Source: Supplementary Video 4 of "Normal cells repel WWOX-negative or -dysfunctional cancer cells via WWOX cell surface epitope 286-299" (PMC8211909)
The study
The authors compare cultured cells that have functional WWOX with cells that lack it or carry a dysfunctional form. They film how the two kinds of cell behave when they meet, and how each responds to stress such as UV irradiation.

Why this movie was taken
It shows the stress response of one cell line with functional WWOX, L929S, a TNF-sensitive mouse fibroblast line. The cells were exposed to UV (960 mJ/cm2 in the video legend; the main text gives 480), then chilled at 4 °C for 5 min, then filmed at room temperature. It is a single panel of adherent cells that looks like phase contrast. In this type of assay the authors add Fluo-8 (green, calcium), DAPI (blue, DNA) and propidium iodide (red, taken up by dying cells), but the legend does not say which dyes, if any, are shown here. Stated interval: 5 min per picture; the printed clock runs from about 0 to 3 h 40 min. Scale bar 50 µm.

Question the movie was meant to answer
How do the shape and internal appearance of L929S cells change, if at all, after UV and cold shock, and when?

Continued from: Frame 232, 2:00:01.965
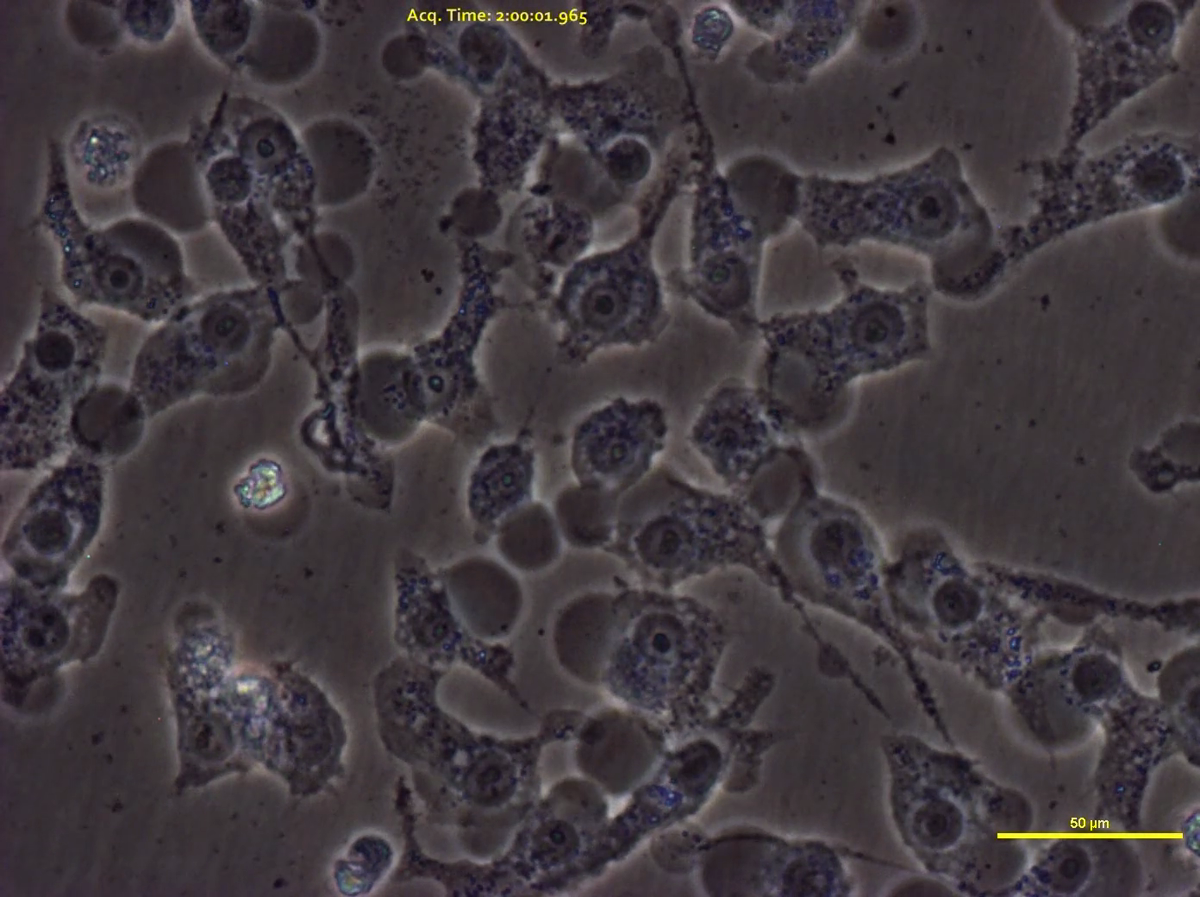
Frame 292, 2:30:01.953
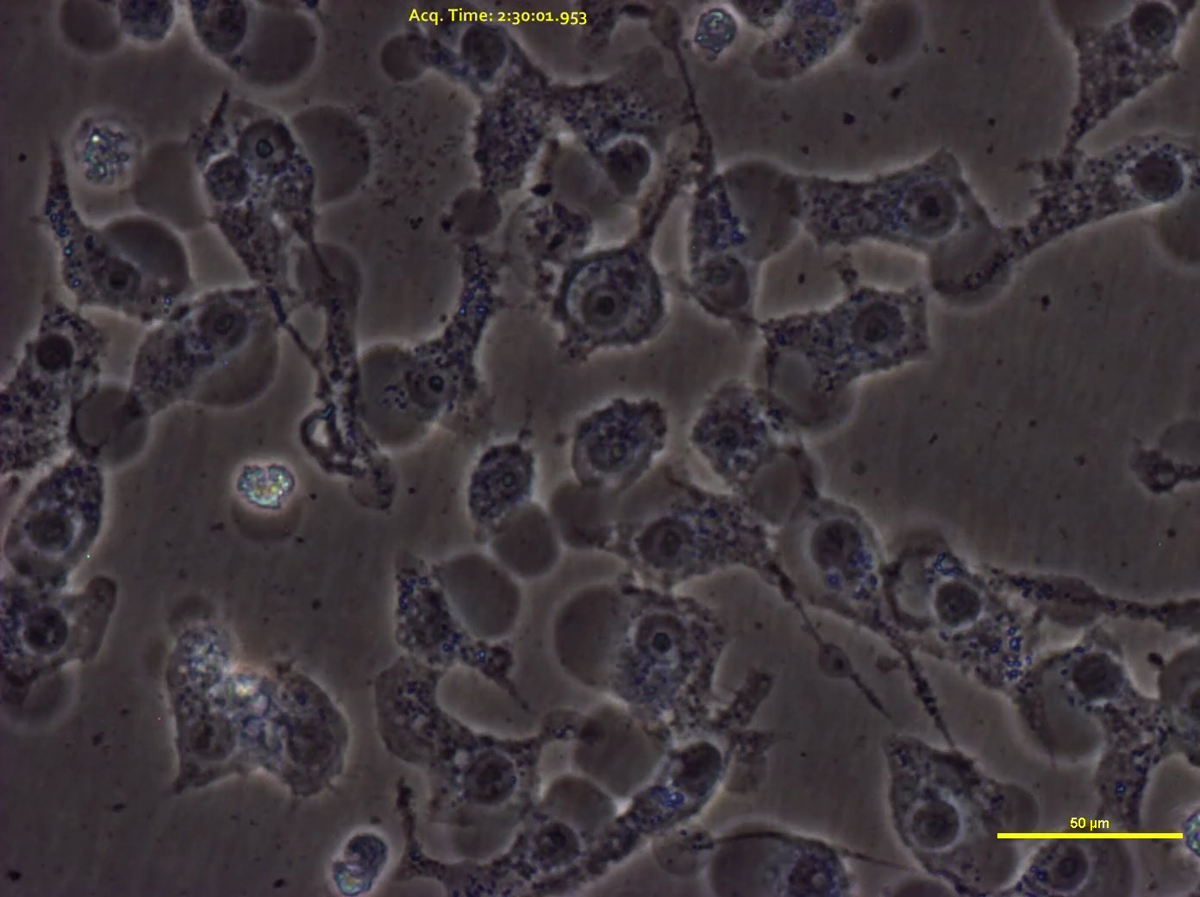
The fibroblasts are still taking on fluid, most obviously at a few compliant patches. The elongated cell beside the paired spindle cells, whose lower margin had just begun to bulge, balloons steadily there into a broad, smooth dome while its nucleus stays in place, so its membrane is probably lifting off a weakened cortex. Beside the thin process of the spindle pair, the smaller of two adjoining blebs fades by about 2:15 while the upper one enlarges. The two may have merged, or fluid may have moved into the larger, softer one. The round cell above centre loses its ragged lower-right flap by about 2:15-2:20 and becomes smooth and sharply rimmed, through edge retraction or swelling of its body.

Of the older blebs flanking the spindle pair, the left one holds its width and the right one creeps from about 23 to 26 µm, yet both pale toward the medium. Continued dilution with so little growth suggests that solute is escaping as water enters, perhaps through a leaky membrane, although thinning would also pale them. Their outlines remain intact.

The lower-left granular body dims further. Nuclei now hold their small, dark state without further shrinkage, so condensation has largely run its course without fragmentation.

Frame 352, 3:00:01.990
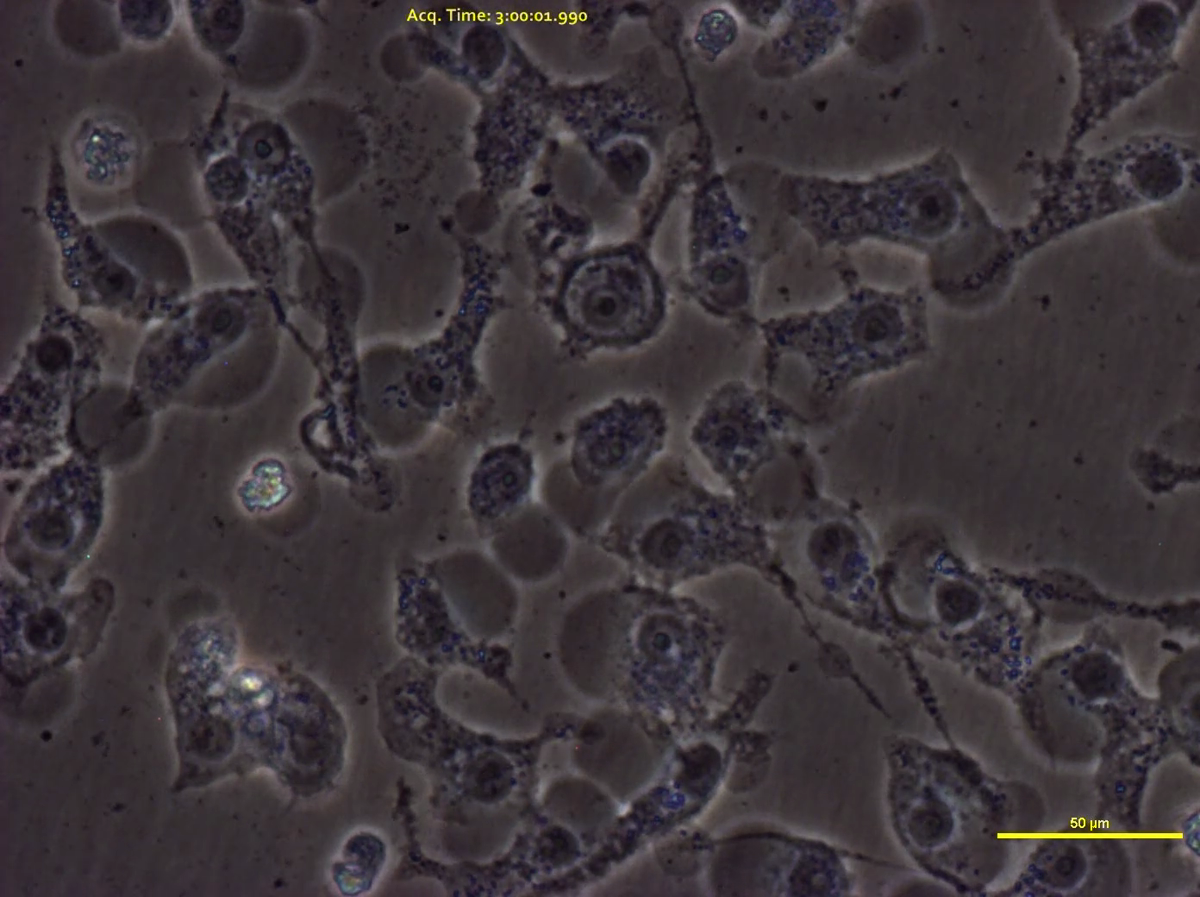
The fibroblasts have moved from inflation toward plateau and leakage. The polygonal cell right of centre keeps the broad dome below its nucleus through 2:45, but from about 2:50 the dome pales until it merges with the bright fringe of the medium at 3:00, its outline still traceable. The cell's own cytoplasm brightens slightly over the same minutes. Dry mass therefore seems to leave both compartments together, as a newly permeable membrane would allow, and no sudden tear is seen.

A neighbour behaves similarly: the bleb on the pointed end of the upper-right polygonal cell pales nearly to the medium over the same period. The blebs flanking the paired spindle cells also fade, the right one still creeping outward. The bleb near the left edge grows only from about 21-22 to 23 µm.

The round cell above centre, already smooth, thickens its dark rim, probably as its body rounds further.

Nuclei stay small and dark with whole outlines and no fragmentation. Without a visible dye signal, membrane permeability and death remain unproven.

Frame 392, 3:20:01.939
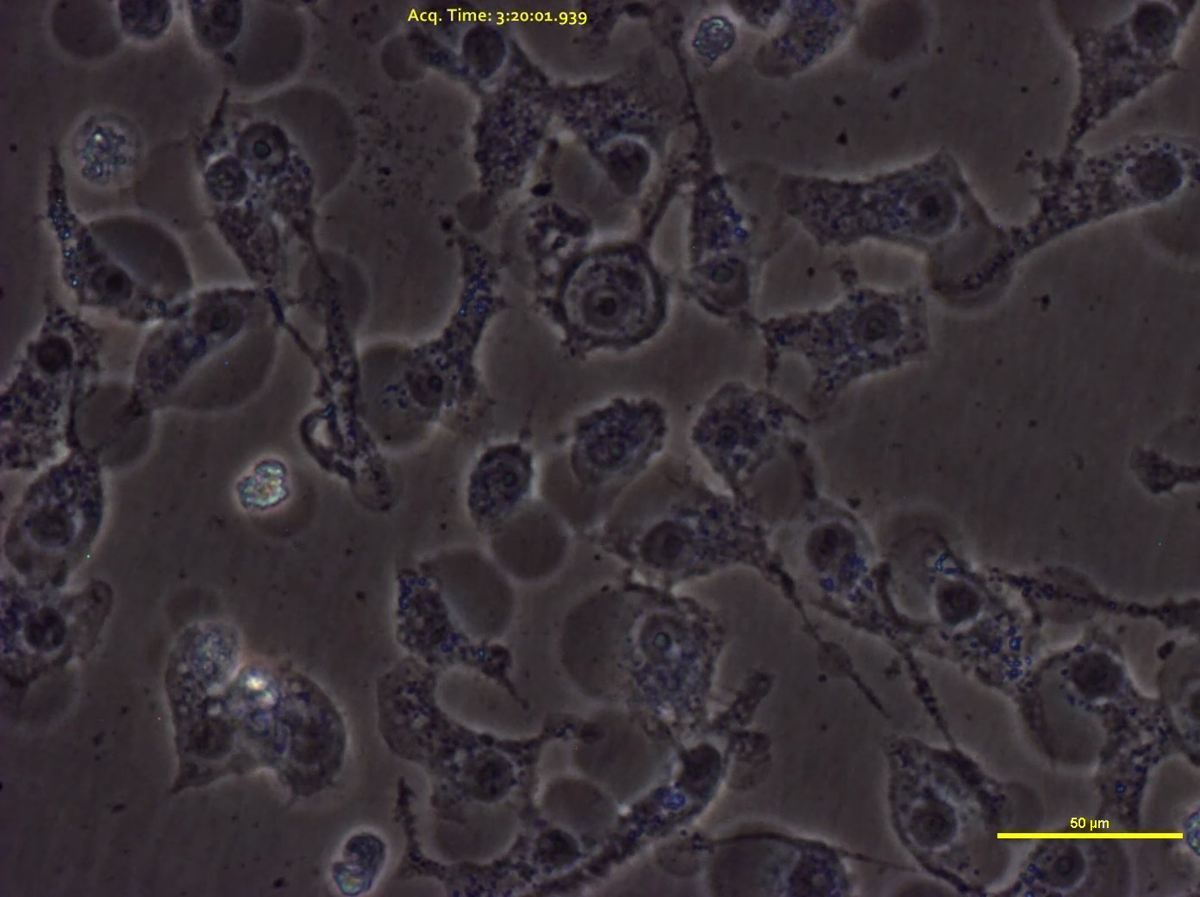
The fibroblasts have largely stopped changing, and most now look like inert swollen bodies rather than cells actively responding. No new large bleb appears in these 20 minutes. The broad dome on the elongated cell beside the paired spindle cells and the bleb near the left edge hold nearly the same outlines. Others keep losing contrast: the dome of the polygonal cell right of centre is reduced to a faint outline, and the bleb on the pointed end of the upper-right cell becomes as bright as the medium. The bleb right of the spindle pair pales little and shifts along the cell, drawing in below while extending above. Continued solute loss through a permeable membrane with little osmotic drive left would explain the fading.

Granules, processes and nuclei also keep almost the same arrangement. Live fibroblasts normally reshuffle organelles and ruffle their edges within minutes, even if more slowly at room temperature, so this stillness suggests exhausted ATP or a collapsed cytoskeleton, and probably death in many cells. Nuclei remain small, dark and whole, without apoptotic fragmentation. Condensed nuclei beside diluted blebs fit a lytic, swelling death better than classical apoptosis, but stillness alone cannot prove membrane failure.

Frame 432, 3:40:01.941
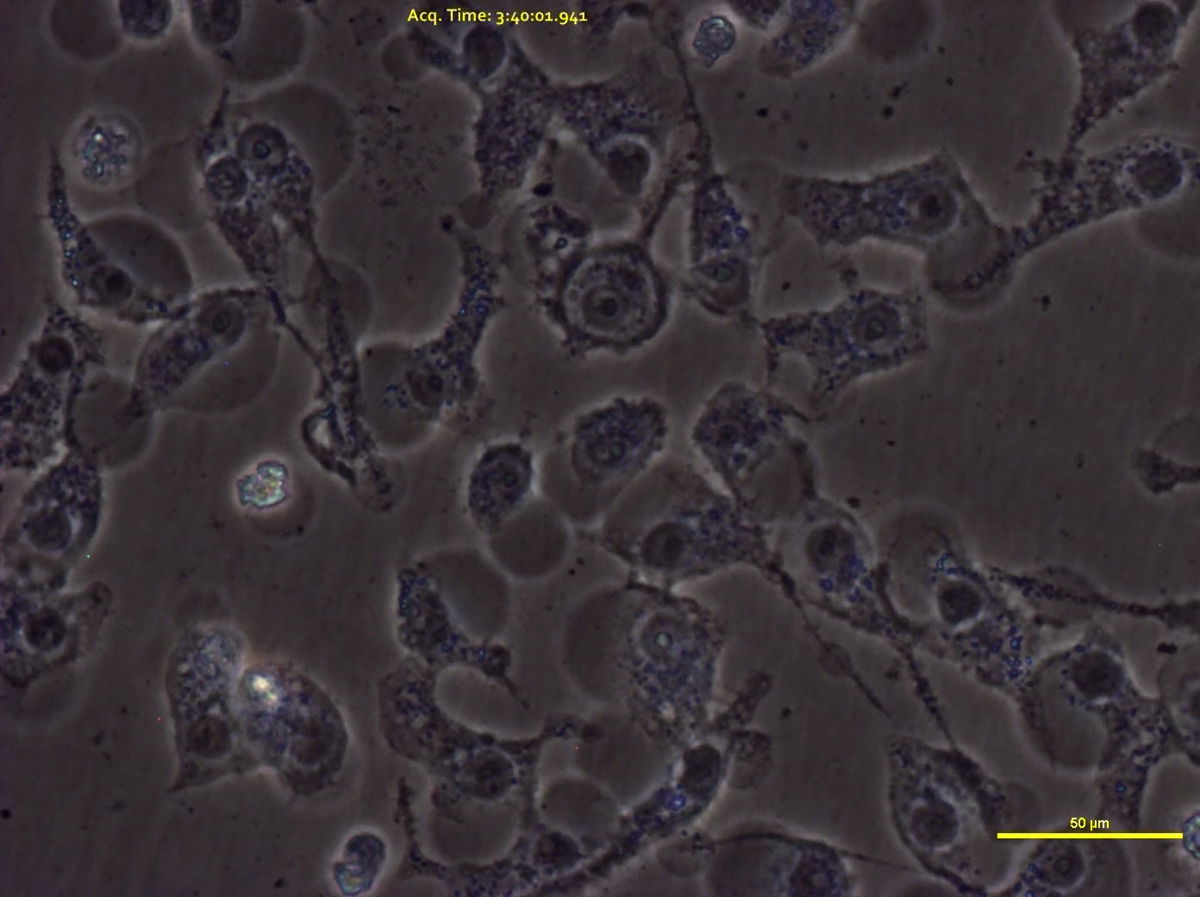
The fibroblasts remain in their swollen end state: over these 20 minutes no new large bleb appears, none abruptly disappears, and granules and nuclei keep their places. Fluid movement and cytoskeletal activity have probably both run down, although the bleb outlines, some barely traceable, show only that a boundary persists, not that it is sealed. The main exception is in the lower-left group, where the hazy material between two cells clears and their boundary sharpens, perhaps through settling or further leakage of the granular body.

Across the film, blebs appear within minutes, inflate from about 15-20 minutes, slow at different times between about 1 h 40 min and 2 h 30 min, and have mostly stalled by 3 h. Nuclei darken and shrink from about 17 to 13 µm, mainly between 55 min and 2 h, then stay whole. Nuclear condensation without fragmentation, beside swelling blebs, fits a lytic swelling death with cortical failure better than classical apoptosis, although slow apoptotic signalling at room temperature cannot be excluded. Death remains unproven without a membrane dye, and this single panel cannot separate the contributions of UV, chilling and WWOX.

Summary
L929S fibroblasts hold their shape through adhesions, actin and microtubules, and their volume through an actin cortex and ion pumps. After UV and chilling, these supports failed unevenly. At 0:00 most cells were still spread, with a few small blebs. By 0:05 blebs were enlarging, and some were withdrawn by 0:30, so cortical repair was probably still possible. From about 15-20 minutes, larger blebs inflated, many reaching 12-20 µm and some over 25 µm, and they paled as they grew. This fits water entry and dilution, probably because pumps faltered or channels leaked. Meanwhile nuclei darkened and shrank, from about 16 µm wide at 0:55 to 13 µm at 2:00, so chromatin probably condensed. Some blebs stopped widening by about 1:40, others only around 2:30, while new sites gave way. From about 2:50 the broad dome of one cell and a neighbour's bleb faded into the medium without visible tearing, suggesting that solutes were escaping. From 3:20 to 3:40 organelles and margins barely moved. Cell bodies stayed attached and nuclei small but unfragmented, which resembles a lytic swelling death more than classical apoptosis.

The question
L929S cells change greatly. Small margin blebs enlarge by 0:05, and sustained ballooning begins around 15-20 minutes. Most cells carry large blebs by 0:55 (compare 0:00); these pale by 1:50-2:30 and many become ghost-like and static by 3:40. Internally, nuclear outlines and nucleoli sharpen early, with focus contributing to the first step. Then, mainly from 0:55 to 2:00, most nuclei become smaller, rounder and darker, nucleoli grow harder to see in many, and the cytoplasm becomes more granular. No nucleus fragments.

The movie answers clearly what happens to shape and when, and shows nuclear condensation in outline. Without visible dye signals, calcium, DNA state and death are unproven. Without untreated, UV-only or cold-only cells, the cause cannot be assigned. In the companion film of L929R, the line the study contrasts with L929S, the same treatment also produces pale sacs, but they first become obvious between 0:30 and 1:00. Ballooning is therefore not unique to L929S.

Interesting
1. Large blebs grow while small ones vanish. The star-shaped cell keeps its big flank bleb but loses both small ones between 1:10 and 1:40. Pressure may drain fluid from tightly curved blebs into broader ones, or local cortex may contract them. Confidence is moderate. Photobleaching a cytosolic dye in one bleb would test exchange; blebbistatin would test contraction.

2. Nuclei condense while the blebs swell. Earlier work on UV plus cold reports condensed nuclei, one nuclear bubble per cell and little DNA fragmentation at low temperature (PMC4480731). Here condensation is clear, but blebs arise at margins and several can form on one cell. Confidence in the shrinkage is high and in its cause low. A DNA dye with a nuclear-envelope marker would test both.

3. Blebs pale after growth stalls, and one dome fades within about 20 minutes from 2:50, possibly because protein leaks through permeable membranes. Confidence is moderate, since flattening also lowers contrast. Propidium iodide, graded dextrans and lactate dehydrogenase release would show when and how large the leaks become; NINJ1 loss would test programmed rupture.

4. Thin processes right of centre are smooth at 0:05, bumpy by 0:55 and clearly beaded by 1:25. Microtubule loss or membrane tension combined with swelling could cause this. The mechanism is a guess. Tubulin imaging, taxol and osmotic support such as sucrose could separate these.

